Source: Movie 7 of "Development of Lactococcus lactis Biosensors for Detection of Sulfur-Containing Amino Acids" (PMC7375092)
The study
The authors build Lactococcus lactis strains that report methionine or cysteine, through growth or fluorescence, and test them on samples and on other lactococcal strains.

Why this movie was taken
It is one of a series in which the methionine sensor is co-cultured with different strains. The sensor, WTmet, makes GFP constitutively (green), so green marks cell identity, not methionine level. It cannot make methionine and lacks the PrtP proteinase and the Opp and DtpT peptide transporters, so it depends on free methionine. The partner, NCDO176, has no GFP (dark cells) and has PrtP, so can use casein. Both sit on a thin agarose layer of defined medium with casein and 19 amino acids but no free methionine, at 30 °C. Single panel, bright-field and GFP overlaid. The printed clock runs from 0 to about 22.6 h, averaging about 10 min per frame. Scale bar 15 µm.

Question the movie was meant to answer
Does the green sensor strain grow beside NCDO176, and how do the two populations change over time?

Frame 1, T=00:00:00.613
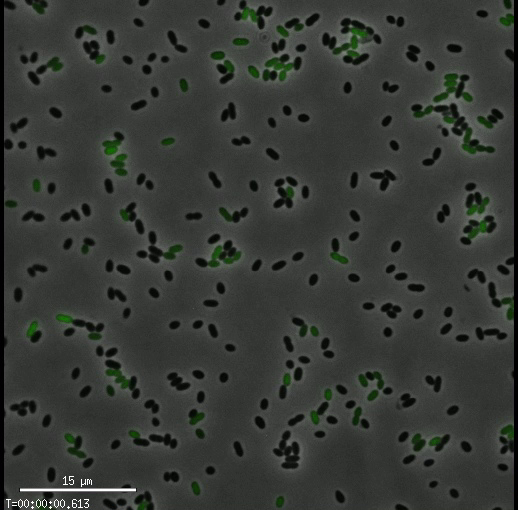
Two lactococcal populations have just been placed together where methionine is bound up in casein. NCDO176, the unlabelled cells, carries PrtP, a proteinase that in lactococci is anchored at the cell wall and cuts casein into peptides. Lactococci normally import these, mainly through Opp, and intracellular peptidases break them down to amino acids. The sensor, identified by constitutive GFP, cannot enter this route: it lacks PrtP, Opp and DtpT and cannot make methionine. With the other 19 amino acids supplied, its protein synthesis, and so its growth, should depend on free methionine, probably from NCDO176, either leaking from its cells or released outside them. The experiment tests whether that sharing is enough, and who gains from it.

At time zero the community is a sparse single layer with plenty of open agarose. NCDO176 clearly outnumbers the sensor. Both are short ovoid cells, alone, in pairs or in short chains, and some are constricted at mid-cell, a sign of division begun before or around plating. Many sensor cells already touch NCDO176 in mixed clumps, probably formed during mixing, while a few sit alone, so distance from the partner varies. GFP brightness differs between sensor cells, but this does not report methionine. Growth cannot be judged from one frame.

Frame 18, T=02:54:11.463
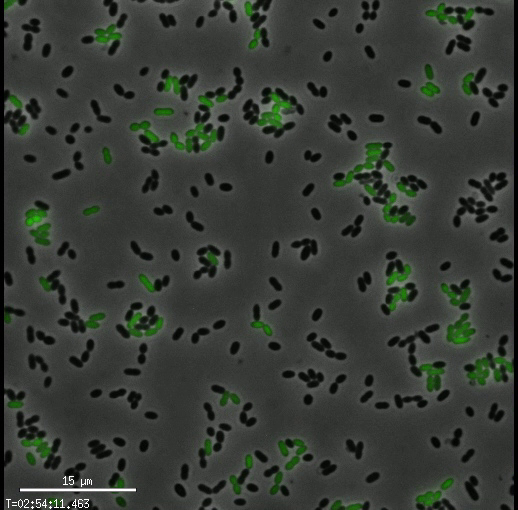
NCDO176 has already left lag, while the sensor has hardly begun to grow. Followed individually, most isolated NCDO176 cells lengthen and some constrict or become pairs, so the partner's cell area rises by about a fifth between 1 h and 2:54. Solitary cells gain about as much as clumped ones, though most have not yet completed a division. Growth is uneven, probably because cells differ in how far they have adjusted to the agarose and built up proteolysis and peptide uptake.

The sensor gains at most about a tenth in area. The lone sensor cells have not founded colonies, and those in mixed clumps keep nearly the same number and arrangement. One touching NCDO176 now shows two distinct lobes, but it was already slightly constricted, so leftover methionine could explain that step. Touching the partner gives no clear advantage yet.

GFP brightens in many sensor cells, perhaps because protein accumulates or matures without being diluted by division; a focus change could contribute. It is not evidence of methionine supply. Dense clumps newly in view entered through stage drift, so the total cell count would overstate growth.

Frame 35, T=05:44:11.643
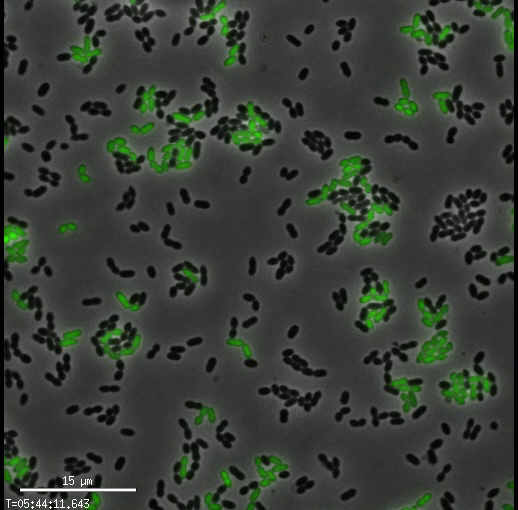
NCDO176 keeps growing, slowly and very unevenly, while the sensor has completed only a few divisions. The large all-NCDO176 clump beside the mixed clumps has gained roughly half again as many cells in under three hours, and a smaller group has nearly doubled. Solitary partner cells mostly lengthen, constrict or split into pairs, and a few hardly change. Taken together, solitary cells gain about as much area as clumped ones, roughly a fifth to a quarter, so the unevenness lies mainly between lineages. Clumped cells may still capture casein peptides released by neighbours' PrtP, but crowding gives no general advantage here; the fastest groups could simply descend from cells that left lag earlier.

Sensor cells do grow a little: lone rods have pinched into bent pairs, and some in mixed clumps lengthen or add a cell. Because distant cells divide as well as those touching NCDO176, contact is still not decisive. Either stored methionine is supporting a last division, or a little free methionine is diffusing through the agarose; these frames cannot separate the two. Sustained doubling would favour supply from the partner, whereas arrest would favour stores.

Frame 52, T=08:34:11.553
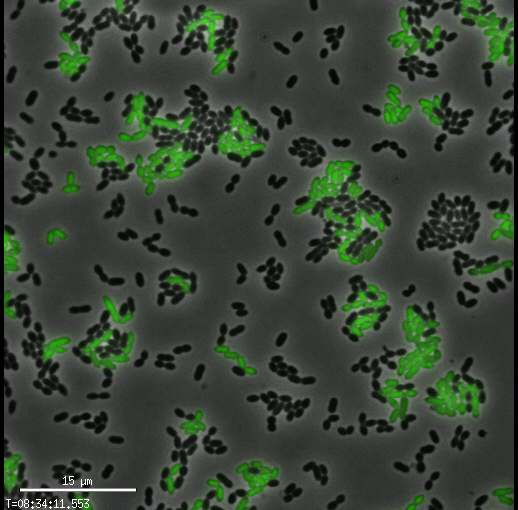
The sensor has moved from scattered last divisions into sustained growth, which weakens the idea that it was only spending stored methionine and favours a continuing outside supply. Its cells spread gradually in the mixed clumps, and sensor area grows by roughly half. Two neighbouring sensor groups expand until they meet. NCDO176 is probably releasing methionine while digesting casein peptides, though trace methionine in the medium cannot be excluded without a partner-free control.

Supply now looks partly local, but contact is not necessary. A sensor group a few micrometres from NCDO176 gains several cells, while the two most isolated pairs add about one cell or merely lengthen, growing less than the average patch. Sensor cells enclosed by a small partner group go from two to about three, close to that average, so being surrounded neither speeds nor blocks them.

NCDO176 meanwhile slows, gaining only about an eighth in area. The large pure clump grows by perhaps a third and partner cells fill a gap between two mixed clumps, while many solitary cells and pairs lengthen or pinch without adding many cells. The sensor's growth thus follows the partner's, as expected if proteolysis must build up before methionine is spared.

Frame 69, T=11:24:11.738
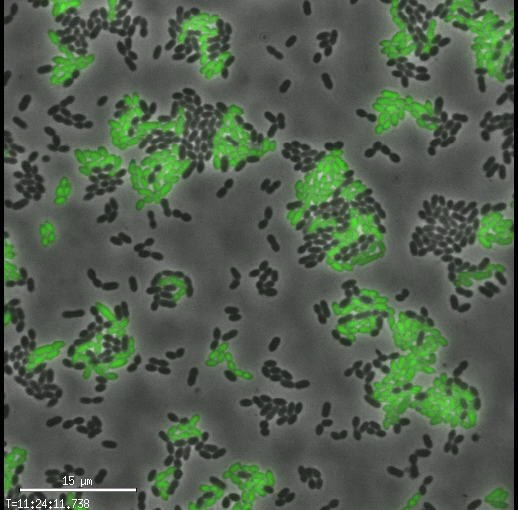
The sensor keeps dividing steadily and is now out-expanding NCDO176 in many places, as a consumer can when others pay for proteolysis. In the densest area, neighbouring sensor groups push outward and fuse into one nearly continuous band. Elsewhere a free-standing group grows until it bridges to sensor cells in a mixed clump.

The two most isolated sensor pairs I described earlier also divide, becoming compact clusters of about four cells. That softens the earlier view that supply is local: methionine now probably diffuses more widely, although a trace in the medium remains possible. The sensor cells enclosed by a small partner group grow from about three to five, so they keep pace with the average patch.

NCDO176 grows modestly, by about a tenth in area, and solitary cells gain as much as clumps. Since the first hour most solitary founders have roughly doubled their area, about one division in ten hours, while a few groups have grown several-fold. The slow cells may lack functional PrtP, since the gene is plasmid-borne in many lactococci, or may simply differ in vigour; the movie cannot tell which. The paler partner cells brighten together with the surrounding agarose, so this is not lysis.

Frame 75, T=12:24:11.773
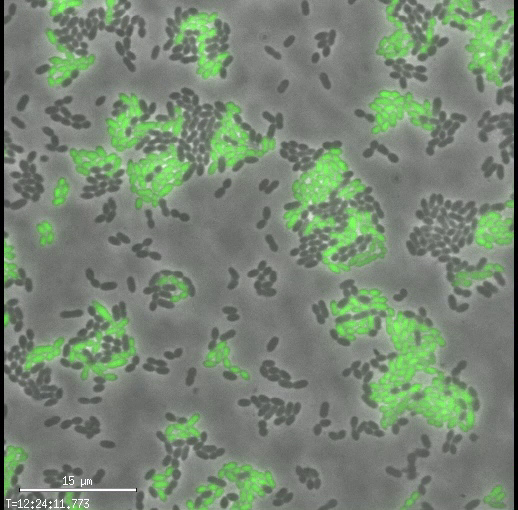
Over this hour the sensor expands by less than a tenth or so and NCDO176 almost not at all, so the community is growing very slowly. The free-standing sensor group bridging to NCDO176 fills out a little as cells lengthen and press together, and the large sensor band thickens slightly around its remaining gap. The two isolated sensor clusters still have about four cells each. In contrast, the pure NCDO176 clump keeps nearly the same outline and packing, and most solitary partner cells show no division.

Lactococci in rich medium can double in under an hour, whereas even at its fastest here the sensor needed roughly five to seven hours, so it is probably limited by a slow trickle of methionine. If NCDO176 is the source, its proteolysis and peptide processing could continue to release amino acids with little growth of its own, though its activity is not visible here. One hour is too short to tell slow growth from the start of a plateau. The paler cells accompany a field-wide brightening. Above that background GFP has stopped rising, so the brighter look of sensor patches is not a response to methionine.

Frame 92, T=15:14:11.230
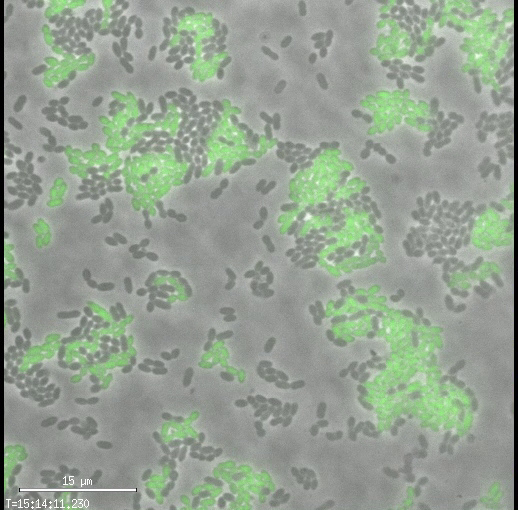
The community is approaching a plateau, and NCDO176 reaches it first. Over nearly three hours the sensor only creeps outward, by roughly 10 to 20 percent, where earlier it grew by about half in a similar time. Its largest band closes the last narrow cleft to the neighbouring sensor group, and the free-standing group widens slightly, so some cells still elongate or divide. The two isolated clusters remain at about four cells, one lengthening a little, despite open agarose around them, which argues against crowding as the main brake.

NCDO176 is essentially stalled: its pure clump keeps nearly the same outline, and solitary cells show almost no further division. With both strains slowing, a shared limit such as lactic acid build-up or sugar depletion is plausible. Alternatively, methionine release may have fallen as the partner became inactive; the movie cannot separate these.

Sensor GFP falls by about a third above background as growth slows, while background and partner cells turn paler. In lactococci with constitutive GFP, fluorescence drops as the cell interior acidifies (PMC8719527), so acid is a plausible cause, though bleaching or reduced synthesis could contribute. It does not show GFP loss, death or lysis.

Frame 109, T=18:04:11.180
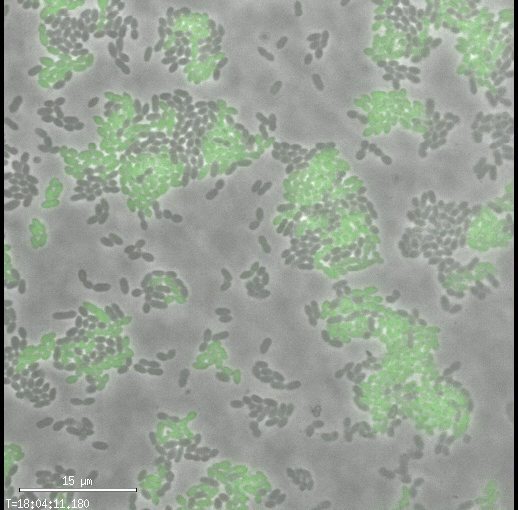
The community is entering stationary phase, and the first cells fail. The fused sensor band, the pure NCDO176 clump and the two isolated sensor clusters keep almost the same arrangement for nearly three hours, with only a few percent of further sensor spread. Open agarose remains, so a shared limit such as acid or sugar exhaustion is still plausible, as is a failing methionine supply.

One solitary NCDO176 cell a few micrometres from the sensor band abruptly loses its dense contents between 15:54 and 16:04, leaving a shrunken, crumpled remnant, which probably means lysis by its own autolysins or a prophage. Soon after, two sensor cells separately lose GFP within one frame while their neighbours keep it: one at the edge of a mixed clump between 16:34 and 16:44, one inside the fused band by 16:54. Both keep a cell-shaped outline, so their membranes probably failed and GFP leaked out. Spilled amino acids and peptidases bring no burst of sensor growth, and so few cells cannot explain the earlier supply.

GFP also fades steadily across all patches. With growth halted, dilution by division cannot explain this; bleaching, reduced synthesis or acid quenching of GFP could. Most fading sensor cells keep their shape, so this gradual change does not show death.

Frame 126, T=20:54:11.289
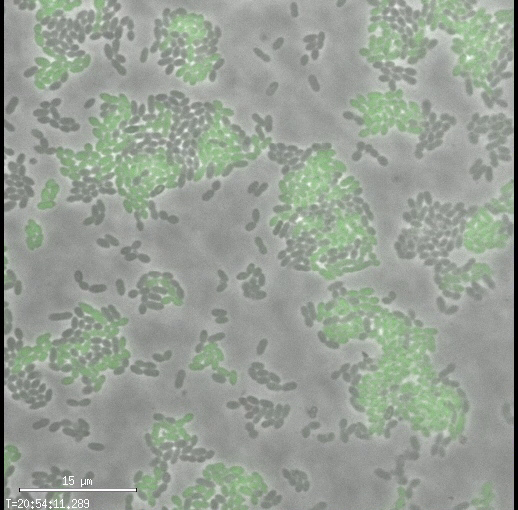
The community stays in stationary phase, and scattered sensor cells continue to fail. The fused sensor band, the pure NCDO176 clump and the isolated sensor clusters keep nearly the same outlines and cell arrangement, so there is no sign that growth has resumed.

Within the large mixed clump, two more sensor cells separately lose GFP while their neighbours keep it. One at the patch edge becomes a dark-rimmed, pale-centred shell between 19:04 and 19:24, and another, bordering partner cells, darkens between about 20:14 and 20:24. Such abrupt, single-cell loss suggests that their membranes failed and GFP leaked out, probably through autolysin or prophage activity in starved or acid-stressed cells. The sensor cell in the fused band that had already lost its GFP turns pale inside.

These losses differ from the gradual GFP fading that continues across all patches, which still fits bleaching, reduced synthesis or acid quenching. Any methionine spilled by the failing cells triggers no visible regrowth, which weakly favours a shared limit such as acid or sugar exhaustion, although so few cells may release too little to matter.

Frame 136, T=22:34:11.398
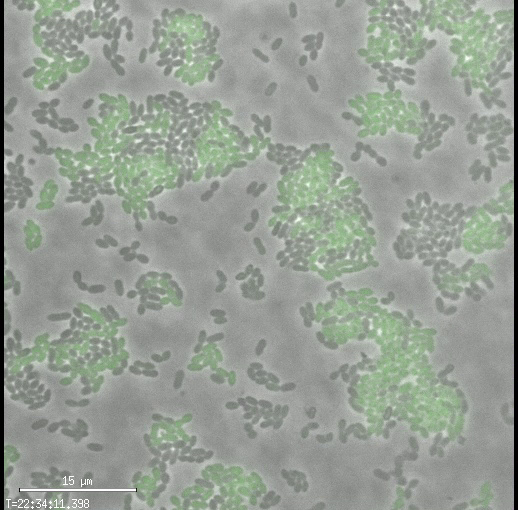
Both strains remain in stationary phase to the end, without growth, while isolated sensor cells go on failing. One sensor cell among partner cells loses its GFP between 21:04 and 21:14, and another at a patch edge becomes a dark-rimmed shell between 21:44 and 21:54, while their neighbours keep their GFP. The losses remain single cells and have not spread into a wave of death. Elsewhere outlines and arrangement hold, but ovoid shape shows only that walls are intact, not that cells are viable. Gradual GFP dimming continues across all patches.

Over the whole movie, the sensor did grow beside NCDO176, mainly between about 6 and 15 h, and increased its area roughly threefold while the partner less than doubled. NCDO176 grew first and slowed first. This fits cross-feeding: the partner probably pays for casein breakdown and releases methionine that the sensor uses. Growth of isolated sensor clusters suggests that methionine diffuses beyond contact. A trace in the medium is a weaker alternative, because beside SK11 on the same medium, in a companion movie, the sensor scarcely grows, though SK11 might take up such a trace. Acid, sugar exhaustion or failing methionine supply could explain the sensor's arrest.

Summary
NCDO176 has the PrtP proteinase to open casein. The sensor, lacking PrtP, peptide transporters and methionine synthesis, must take up free methionine, probably released by NCDO176. NCDO176 was already lengthening and dividing in the first 3 h, while the sensor barely grew. By 5:44 sensor cells had completed a few divisions that stored methionine could explain. Between about 6 and 12 h the sensor divided repeatedly, more than stores would readily support. Its patches fused into bands, and even two isolated pairs became clusters of about four cells. NCDO176 meanwhile slowed, most solitary cells completing about one division. Sensor growth slowed from about 12 h and had almost stopped by 18 h, with agarose still open. Acid, sugar exhaustion or failing methionine supply could explain this. One NCDO176 cell probably lysed near 16 h, and at least six sensor cells abruptly lost GFP, one by one, between about 16.5 and 22 h. The gradual GFP fading across all patches does not show death.

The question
The movie answers this partly. It shows clearly that the sensor grows beside NCDO176: compare 5:44 with 12:24, when scattered sensor groups have become dense patches. NCDO176 outnumbers the sensor at the start, but in the area that can be followed the sensor spreads roughly threefold by 18 h while the partner less than doubles, which narrows that gap. Both populations then change little from 18:04 to 22:34. The cause of growth is not shown. Methionine released from casein by NCDO176 is the likely explanation; the strain was sequenced as one of three lactococci that secrete amino acids, methionine being among those listed (PMC7163014). But GFP marks identity, not methionine, and there is no partner-free control. In the companion movie with SK11 on the same medium the sensor scarcely grows, which argues against a methionine trace in the medium being enough, unless SK11 consumes it.

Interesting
First, the partner grows before the sensor. NCDO176 expands fastest in the first hours and slows steadily, while the sensor is fastest between about 6 and 12 h. I am fairly sure of the order. Proteolysis may have to build up before methionine is spared, or the partner may release more as its own growth slows. Measuring free methionine over time, with a PrtP-negative partner, would test this.

Second, growth differs more between lineages than between settings. Some NCDO176 groups grow several-fold and others hardly double, yet solitary cells gain on average as much as clumps. Sensor cells enclosed by a small partner group keep pace with the average patch, while the two most isolated pairs lag a little. Two pairs are weak evidence for a local supply; mapping sensor growth against distance to partner cells would test it.

Third, sensor cells fail abruptly in stationary phase, at least six against one NCDO176 cell. Autolysis or prophage induction is plausible, but the numbers are small, and loss of contents is easier to spot in labelled cells. Propidium iodide with autolysin or prophage deletions would test this. The general GFP fading may report acidification, since constitutive GFP in lactococci dims as the cell interior acidifies (PMC8719527); buffering the agarose would separate this from bleaching.

